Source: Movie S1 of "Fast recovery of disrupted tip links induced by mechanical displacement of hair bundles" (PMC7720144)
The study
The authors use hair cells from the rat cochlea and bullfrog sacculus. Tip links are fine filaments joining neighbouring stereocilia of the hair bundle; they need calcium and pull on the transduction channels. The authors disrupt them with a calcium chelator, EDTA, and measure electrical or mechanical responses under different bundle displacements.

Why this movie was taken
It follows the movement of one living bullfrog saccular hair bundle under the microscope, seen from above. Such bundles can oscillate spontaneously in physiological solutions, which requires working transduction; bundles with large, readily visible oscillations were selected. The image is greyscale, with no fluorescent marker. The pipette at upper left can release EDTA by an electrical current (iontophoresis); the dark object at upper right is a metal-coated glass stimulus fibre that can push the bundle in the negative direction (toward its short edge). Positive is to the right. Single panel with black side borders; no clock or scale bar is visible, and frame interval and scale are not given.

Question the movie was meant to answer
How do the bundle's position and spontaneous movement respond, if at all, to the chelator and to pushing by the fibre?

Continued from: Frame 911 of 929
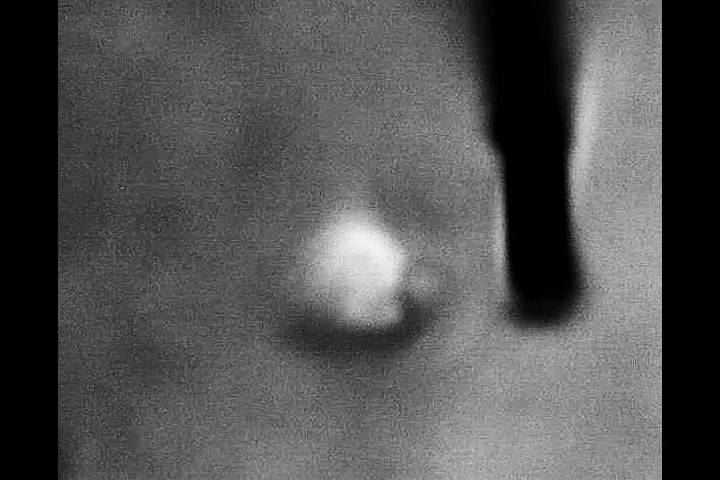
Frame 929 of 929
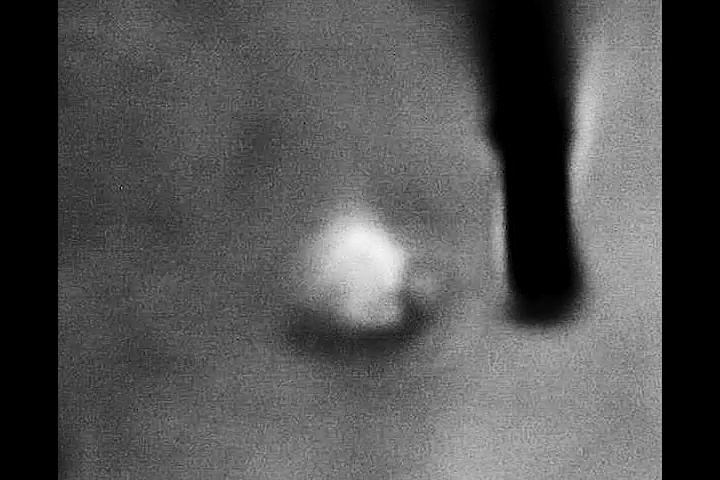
The freed hair bundle is still oscillating at the end, about the same more negative resting position, so its recovered tension and cycling are sustained rather than a brief after-effect of release. In these closely spaced views the tall-side margin repeatedly reverses direction, swinging by almost 3% of the bundle's width. The parked fibre stays still, and the swings far exceed the jitter seen while the bundle was silent.

Across the movie, the bundle oscillated, then jumped positively and fell silent as expected when EDTA parts its tip links. It stayed that way after the pipette left and until it had been pushed toward its short edge. Freed from the fibre, it rested more negatively and its swings returned. Rebinding of cadherin-23 to protocadherin-15, brought together by the push, explains position and oscillation together, and the swings imply working transduction channels.

The links themselves are too fine to see and no current is recorded, so rebinding remains an inference, though a strong one. This single sequence also cannot separate the effect of the push from that of elapsed time.

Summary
The hair bundle's resting position reflects a balance: tip links under tension pull it toward its short edge, and the stereociliary pivots push it back. With taut links and working channels, this balance cycles. Times are frame numbers, because the frame interval is unknown. The bundle oscillated from the start until frame 281, by about 3–4% of its width. Between 281 and 283 it jumped positively, settled by about 291 and fell silent, as expected if EDTA parted its cadherin links. It stayed so after the pipette left (by about 495), so calcium's presumed return did not visibly restore tension. After refocusing (559–577), the fibre met the tall side by 625, probably at the kinociliary bulb, tilted the bundle negatively until about 679 and held it until about 737. As the fibre withdrew, it dragged the bundle positively beyond its pre-push posture. The contact broke between 781 and 783, and the bundle recoiled to a more negative position. From about 800 it oscillated again, clearly so from about 821 to the end. Rebinding of cadherin-23 to protocadherin-15 is a good explanation: the push overlaps the parted ends, and renewed tension restores both position and cycling.

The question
The movie answers this. With the chelator pipette beside it, the bundle shifts positively by about 4% of its width and its spontaneous movement stops; EDTA release itself is not visible, but the jump and silence fit link loss. One or two larger negative swings just before the jump (277–281) resemble the negative movement that EDTA evokes before link rupture in rat cochlear bundles [PMC6464607], though they rest on few frames. Neither position nor oscillation recovers while the bundle is left alone. After the negative push and release, it rests about 5% of its width short of its pre-push margin, similar in size to the original jump, and oscillates at about two-thirds of its earlier amplitude. Comparison with the original absolute position remains unsafe after refocusing, and the cycle is too close to the sampling to time.

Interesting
1. The bundle stayed relaxed and silent for more than 300 frames, including after the EDTA source left, and recovered only after being pushed. Proximity of the link ends, rather than calcium, may limit rejoining. I am moderately sure; slow recovery with time is an alternative. Unaided recovery in mouse inner hair cells took many hours [PMC3679001]. Test: compare unpushed bundles over equal waits, vary push size and duration, and record transduction currents.

2. The fibre dragged the bundle positively before it snapped back (781–783), yet oscillation followed. If links had already rebound, they survived this pull. I am sure of the recoil, and unsure when the links formed. Test: retreat with a non-adhesive fibre, measure force and stiffness, then repeat with EDTA present throughout.

3. The stereocilia stayed compact and tilted together after the presumed link loss, and the putative kinociliary bulb swung with them in both oscillating periods. Other lateral links and the kinociliary attachment may survive EDTA and transmit the push. Intact frog bundles are known to be very cohesive and to move as a unit when pushed at the kinociliary bulb [PMC6464607]. The molecular basis after EDTA is a guess. Test: electron microscopy of the links at each stage, and pushing after cutting the kinocilium free or digesting lateral links.

